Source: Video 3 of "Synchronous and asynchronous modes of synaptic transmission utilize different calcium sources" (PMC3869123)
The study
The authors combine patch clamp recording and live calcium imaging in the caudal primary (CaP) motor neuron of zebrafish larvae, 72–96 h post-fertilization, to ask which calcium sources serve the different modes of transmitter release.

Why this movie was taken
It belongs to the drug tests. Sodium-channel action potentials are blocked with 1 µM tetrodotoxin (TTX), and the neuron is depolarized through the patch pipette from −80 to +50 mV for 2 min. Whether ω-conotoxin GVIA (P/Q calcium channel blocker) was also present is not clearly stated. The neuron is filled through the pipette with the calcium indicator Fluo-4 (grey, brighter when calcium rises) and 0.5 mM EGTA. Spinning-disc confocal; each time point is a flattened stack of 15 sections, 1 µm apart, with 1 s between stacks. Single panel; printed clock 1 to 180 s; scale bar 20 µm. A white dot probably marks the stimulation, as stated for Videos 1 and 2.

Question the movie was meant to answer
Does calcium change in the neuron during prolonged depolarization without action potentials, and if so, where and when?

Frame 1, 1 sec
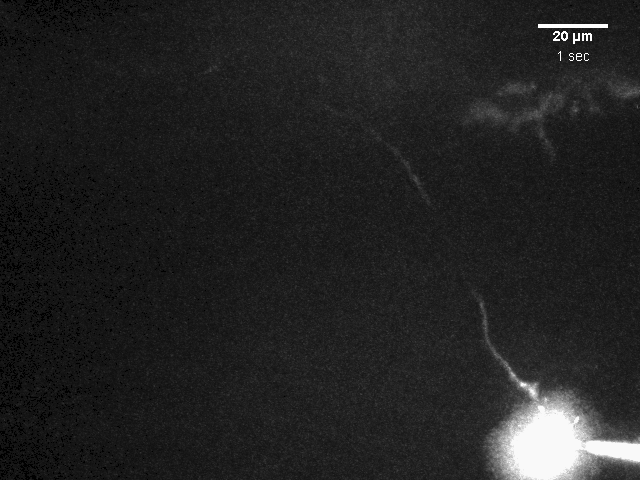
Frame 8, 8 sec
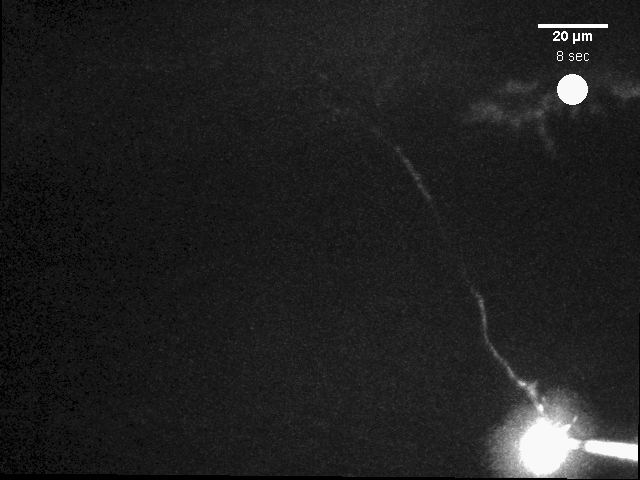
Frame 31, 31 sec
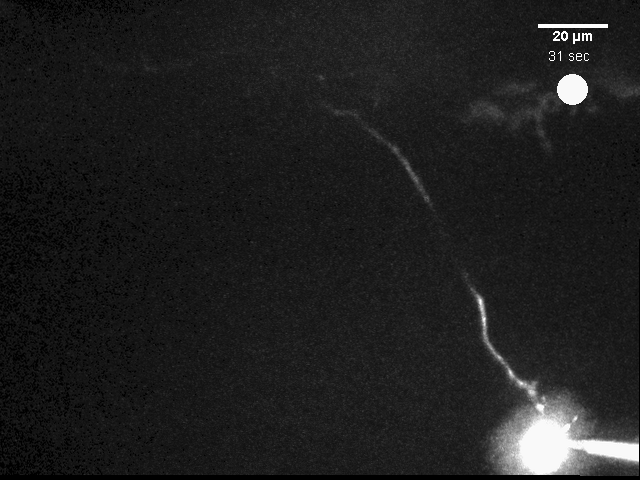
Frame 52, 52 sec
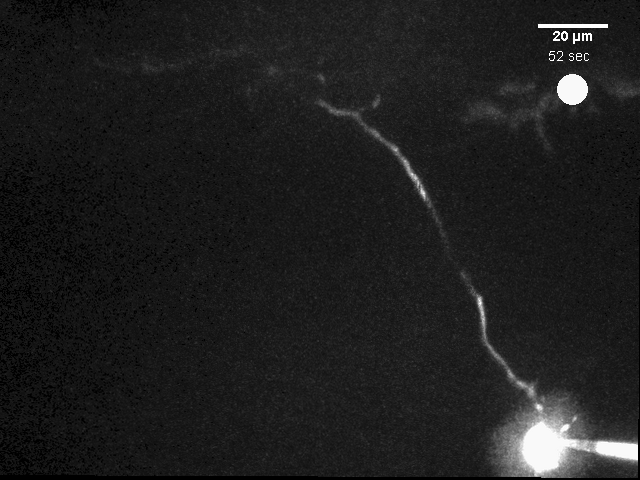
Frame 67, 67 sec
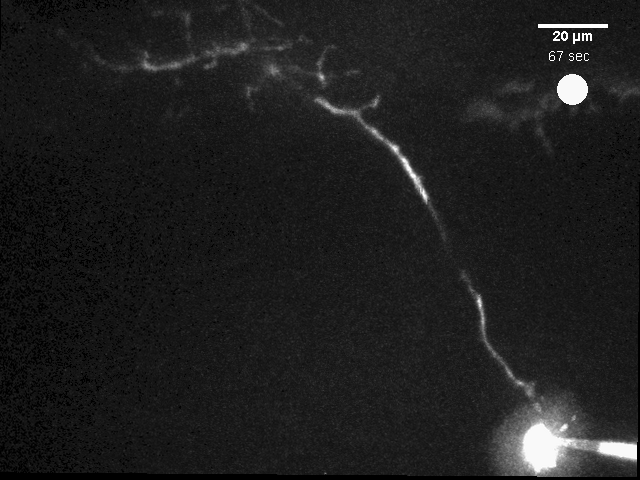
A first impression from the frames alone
Calcium front advances in steps and speeds up outward, with a pause at mid-shaft. Seen: the base rises at 14-19 and the outer proximal shaft at 18-27 (near 3 µm per second). The distal shaft only creeps up until 40, then steps up over 40-46 (near 10 µm per second), and the far branch follows from about 63 at a similar speed. Known: diffusion slows with distance and voltage spreads far faster than this. Inference: successive compartments may each need to reach a threshold before they fire, as in saltatory store release. A slow local build-up through channels could set the same threshold.

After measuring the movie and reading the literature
One axon's calcium wave advanced in jumps
In one zebrafish motor neuron held depolarized with its nerve impulses blocked, calcium moved outward in three runs separated by delays instead of at one steady speed, but the single comparable neuron did not show the mid-shaft stall, and what causes the delays is not known.

First, what counts against a wide claim: the stall is seen in one cell and did not repeat in the one comparable cell. In Video 4 an outward front at 4.9 µm/s predicts arrival on the outer shaft at about 140-142 s without any stall; it arrived at about 138 s. That front may also have been triggered by repolarization, and an earlier signal in that cell faded by about 22 µm.

Within Video 3 the observation holds. Calcium rises at the base at about 14 s and reaches 46 µm at 24 s (3.2 µm/s). The next stretch, from about 61 µm, steps at 40-41 s and runs to 111 µm by 46 s (8.3 µm/s), shrinking as it goes. At 56-57 s a new, larger step appears at 101-111 µm, near the first branch, and reaches 196 µm at 69 s, the far branch at 10.4 µm/s. A single line misses by 3.9 s rms, three segments by 0.7 s, with borders chosen after the fact. The first delay is 6-9 s longer than the first run's own speed would give, not the full 17 s. A second wave hesitated at the same outer place, making 2 of 2 outward waves in this cell. Drift, background and muscle give no matching steps, and the authors' dye-normalised traces have the same shape.

Part of the first delay may be hidden depth where the axon is dim, near the notochord. The first run's speed would need 59 µm of path for 25 µm projected. The paper's plotted distances match the flat image too. The second delay begins in bright axon, so depth is a poor account of it.

Ramp followed by step suits a threshold in each stretch, but the threshold is inferred. Store release is not shown: related drug tests, done with action potentials, gave mixed ryanodine results and no thapsigargin effect. Electrical spread is not shown either, since a passive diffusion model gives similar ramp onsets.

The source paper plots this recording in Figure 11 with one line at 3 µm/s; its points show the same jumps, undescribed in the passages I read. The nearest outside paper I opened, PMC6045568, models neuronal calcium waves that travel or abort. What is left as new is the description of one cell's wave as runs and delays, and the caution that 3 µm/s is an average over them. More TTX cells with per-frame dye reference, depth and voltage imaging are needed.

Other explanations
1. Delay 1 is partly or wholly hidden path length where the axon is dim, about 30% as the main cause of delay 1. For: dim at 46-66 µm in both TTX cells; the axon traverses the notochord by about 80 µm from the soma. Figure 11C distances match the flat image: blue to red ROI is 43 µm in both (my arithmetic), so depth was not corrected there either. Against: first-run speed would need 59 µm of path for 25 µm projected, while a 15 µm dip and return gives about 39 µm; the excess would fall to about 5 s, not zero. It does not explain delay 2, which begins in bright axon at 101-111 µm.
2. Saltatory store release (first reader), about 15%. For: ramp then step; ryanodine and ruthenium red sometimes delayed arrival. Against: thapsigargin and IP3-receptor blockers without effect, though tested with action potentials and GVIA, not TTX.
3. Independent local build-up through channels in each stretch, about 20%. For: ramps ahead of the front; mibefradil with Ni and nimodipine reduced the related signal. Against: ordered travelling steps within each run.
4. Focus, dye filling or display, under 5%. Against: steady muscle and background; ΔG/R traces in Figure 11B show the same ramps and steps.
5. A smooth decelerating front: excluded in this cell by the arrival times.
(Rival 1 concerns delay 1 only, so the figures need not sum to 100.)

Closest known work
PMC3869123 (source, opened): same recording and wave, dye-normalised, already plotted. Left over: the description as runs and delays with separate speeds, in one cell.
PMC6045568 (opened in passages): the nearest outside paper opened; model in which dendrite radius, ER radius and ryanodine receptor density decide whether a calcium wave travels or aborts. Same: geometry can stop a wave. Different: store-driven dendrite model, about 1 µm/ms, no wait and restart described in the passages read.
PMC13754233 (abstract opening only): fire-diffuse-fire in heart cells at 1-2 µm.
PMC9640570 (abstract opening only): dendritic calcium spikes from hot spots.
My searches of PMC titles and abstracts found no slow axonal calcium front with stalls and outward acceleration; that is weak evidence of absence.

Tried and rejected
Withdrawn after checking: (a) that Video 4 repeats the stall. Lack of signal at 50-58 µm at 133-136 s is what its own speed of 4.9 µm/s predicts, and the outer shaft was 1-3 s earlier than a no-stall prediction. At 52 µm the fit (138.5±0.6 s) is later than predicted (134.9), but at 60 µm it is earlier (134.3±1.3 against 136.6); both steps are about 3 counts, so neither decides. (b) A one-way delay: it needed (a). Video 4's inward wave at 16.5 µm/s stands as an observation only. (c) That the ramp favours electrical spread over diffusion: passive diffusion gives similar onsets.
Other counter-evidence: Video 4's outward front starts about 2 s after the nominal end of the 2 min step and may have been set off by repolarization; its arbor rise is graded.
Not used: ROI timing in Videos 1 and 2, whose time base was not verified.

